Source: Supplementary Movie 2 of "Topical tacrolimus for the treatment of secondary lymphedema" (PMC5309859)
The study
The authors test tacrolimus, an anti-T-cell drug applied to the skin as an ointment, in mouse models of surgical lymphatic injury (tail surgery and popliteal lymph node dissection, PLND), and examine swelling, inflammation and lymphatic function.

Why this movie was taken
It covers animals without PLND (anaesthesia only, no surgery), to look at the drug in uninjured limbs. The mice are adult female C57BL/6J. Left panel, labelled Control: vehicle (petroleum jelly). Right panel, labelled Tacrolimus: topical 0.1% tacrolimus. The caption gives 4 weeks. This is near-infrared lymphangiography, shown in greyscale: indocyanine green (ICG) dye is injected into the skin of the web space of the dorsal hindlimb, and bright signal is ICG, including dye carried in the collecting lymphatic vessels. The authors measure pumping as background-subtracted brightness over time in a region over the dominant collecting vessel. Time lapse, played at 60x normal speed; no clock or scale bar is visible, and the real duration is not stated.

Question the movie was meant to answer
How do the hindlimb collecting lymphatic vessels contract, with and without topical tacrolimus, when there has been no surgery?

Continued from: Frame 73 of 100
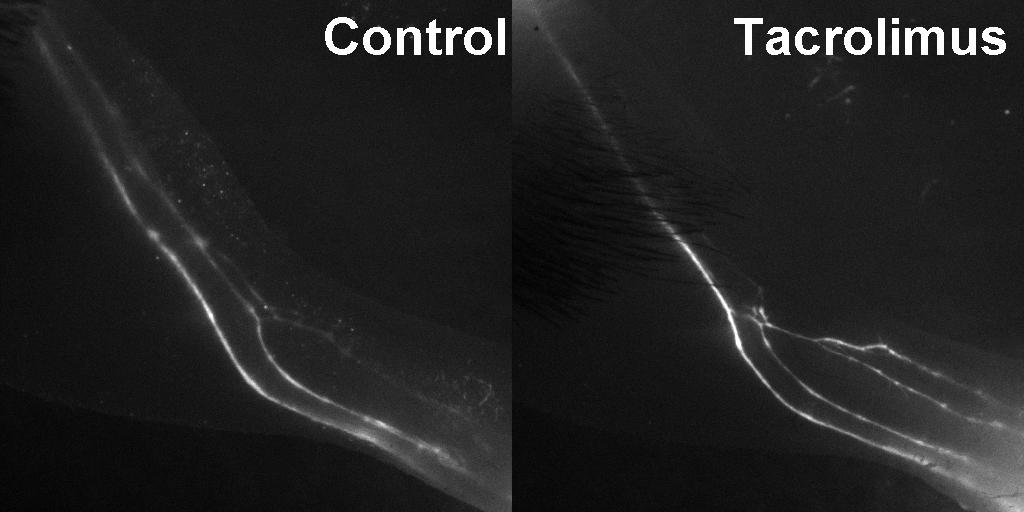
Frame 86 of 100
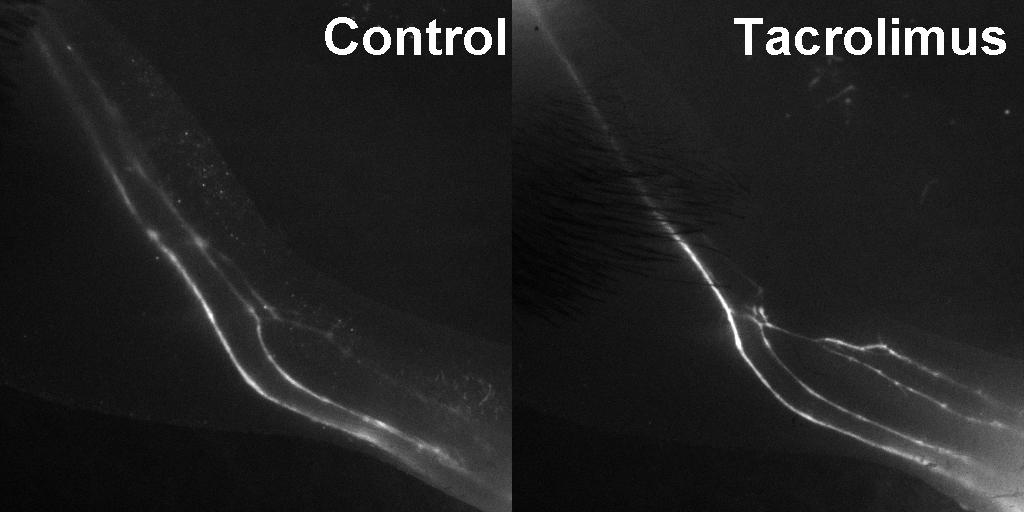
The control limb's dominant collector ejects lymph from its upper stretch twice here, with a refill between. It stays filled above the pooled swelling until frame 77, falls by half by 79, returns by 83, then drops again at 84 and is only partly restored by the end. About fourteen frames separate the beat at 79 from the one before, the longest pause so far. The segment below stays full throughout, as a one-way valve near the swelling would allow: lymphatic muscle above squeezes lymph onward, then relaxes and refills from this reservoir. The neighbouring collector's upper stretch brightens briefly at both dips, so it may take lymph diverted or backed up from a shared outlet; exposure would not move the two vessels oppositely.

The tacrolimus limb's upper collector also pauses, staying full to frame 79, then empties at 80 to 81 and again at 85, and is recovering at the end. The stretch just above the branch cluster brightens with each emptying. The lower beaded branch keeps contracting through the main collector's pause, with clear losses at 76, 79, 83 and 86, which shows that the two have separate pacemakers or at least separate triggers. Both main collectors emptied twice, so this interval gives no contrast between treatments.

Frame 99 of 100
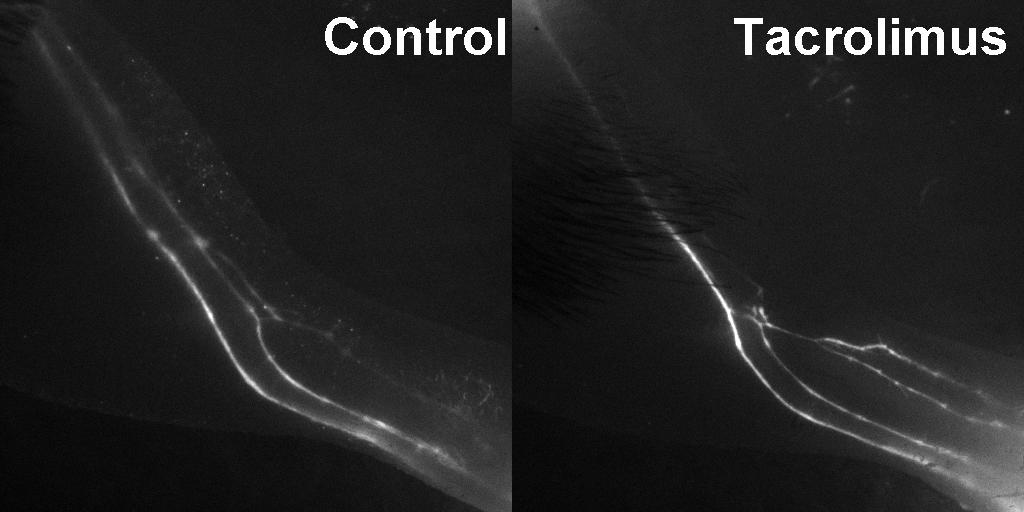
Both limbs' dominant collectors are still pumping late in the movie, with different filling speeds. The tacrolimus limb's upper collector empties at frame 90, is full again one frame later, stays full to 97, then empties at 98 and is only starting to recover at 99. Refilling within a frame suggests a well-supplied segment, and the stretch above the branch cluster brightens at each loss and then dims, as if handing lymph upward. The hair keeps its place, so movement is a poor explanation. The lower beaded branch and its link empty at 89, 92 and 98.

The control limb's dominant collector refills slowly above its pooled swelling, taking about six frames to approach a plateau, then loses half its dye by 96 and climbs back to a nearly continuous line by 99. The segment below stays filled. One arm of its small side loop, faint since early in the movie, carries more dye again, so lymph can return to that route.

Visible pumping therefore persists under tacrolimus with dye confined to vessels, but one animal per treatment cannot show whether the drug changes rate or strength.

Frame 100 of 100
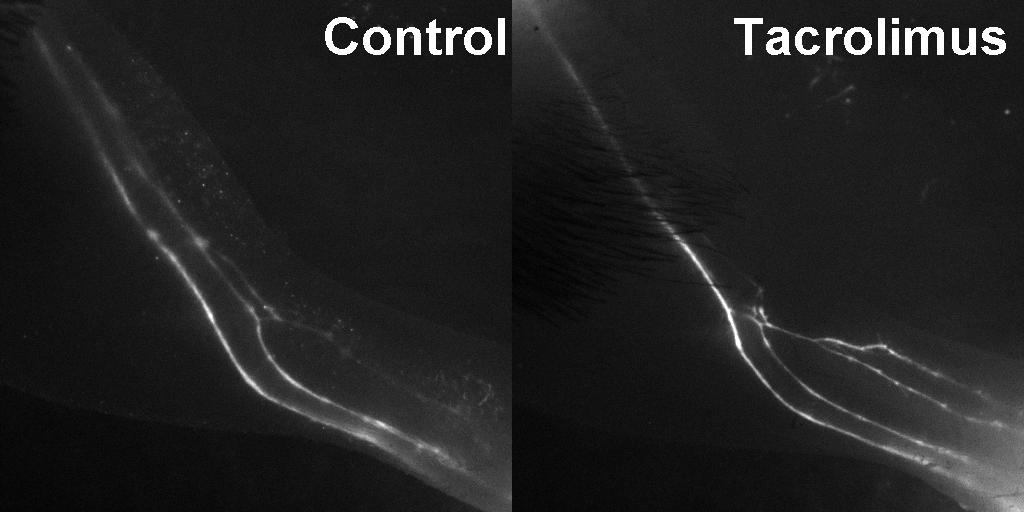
The tacrolimus limb's upper collector refills within this single step, reversing the emptying that closed the last interval. Dye about doubles beneath and above the hair, most clearly in the upper leg, while the hair keeps its place and the skin beside the vessel changes much less. The stretch just above the branch cluster dims slightly, so it is the likely source. Either relaxed lymphatic muscle in the upper lymphangions let lymph in, or the segment below squeezed a bolus up into them; one step cannot tell these apart. The lower beaded branch and its link also regain the dye they lost in their last contraction.

The control limb's dominant collector gains a little more dye above its pooled swelling, still climbing after its last ejection, and the neighbouring collector's upper stretch brightens. The movie ends with both uninjured limbs refilling between beats and dye still contained.

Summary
Lymph entering from the foot skin moves up each hindlimb through collecting vessels. From other work, lymphatic muscle paces and squeezes these vessels (PMC12425481) and one-way valves limit backflow. ICG stays inside narrow vessels throughout, without broad dermal backflow. No clock is shown, so times are frame numbers.

In the control limb, the dominant collector empties above a fixed bright swelling 15 times, losing a third to a half of its dye in a frame or two and refilling over several frames, while the segment below stays full. Beats come every four or five frames up to frame 27, then become slower and irregular, with gaps of up to 14 frames. In the tacrolimus limb, the upper collector empties about 24 times, 12 in each half of the movie, usually recovering within one or two frames; the stretch below brightens as it empties. The lower beaded side branch contracts about two dozen times on its own schedule. The thin collector fills backwards, from the branch cluster toward the foot, over roughly frames 1 to 32.

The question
The movie answers it in part. Uninjured collectors contract rhythmically with and without tacrolimus, by abrupt local ejection and refilling, and keep dye contained. The visible count is higher in the treated limb, mostly because the control slows after frame 27, and single-frame beats in the treated limb could be undercounted. This is one limb per treatment, with no statistics, so it does not show that the drug speeds pumping. In earlier work, topical tacrolimus did not change contraction frequency in lean mice, whose inflammation was not altered (PMC4726274). That study imaged every eight seconds and discarded the first ten minutes because positioning the animal stimulates contraction; a similar early stimulus could explain the control's slowing. Vessel-wall narrowing was not resolved.

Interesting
1. The control's rhythm slows while its beats remain strong. Fading stimulation from handling, deeper anaesthesia or falling lymph load could explain this. Sure of the slowing, unsure of the cause. Test with longer recordings, controlled anaesthesia and repeated injection.

2. The treated limb's thin collector loads in the reverse direction. At frames 11, 16, 24 and 35 the stretch by the cluster empties as the next stretch toward the foot brightens, so contraction probably pushes lymph backward. Valves are reported to be open at rest and to allow some backflow (PMC6650476); missing valves or progressive distension are alternatives. Sure of the direction, unsure of the cause or any link to the drug. Test with faster imaging, valve staining and untreated limbs.

3. Neighbouring segments act as separate pumps. The control's swings stop at the swelling, and the treated side branch beats apart from the main collector while its beads stay fixed. Early branch beats include the cluster and the top of the thin collector; after frame 38 they do not. A valve, junction or break in electrical coupling could set these borders. Fairly sure of the borders, unsure of their cause. Test with calcium imaging and muscle and valve staining.

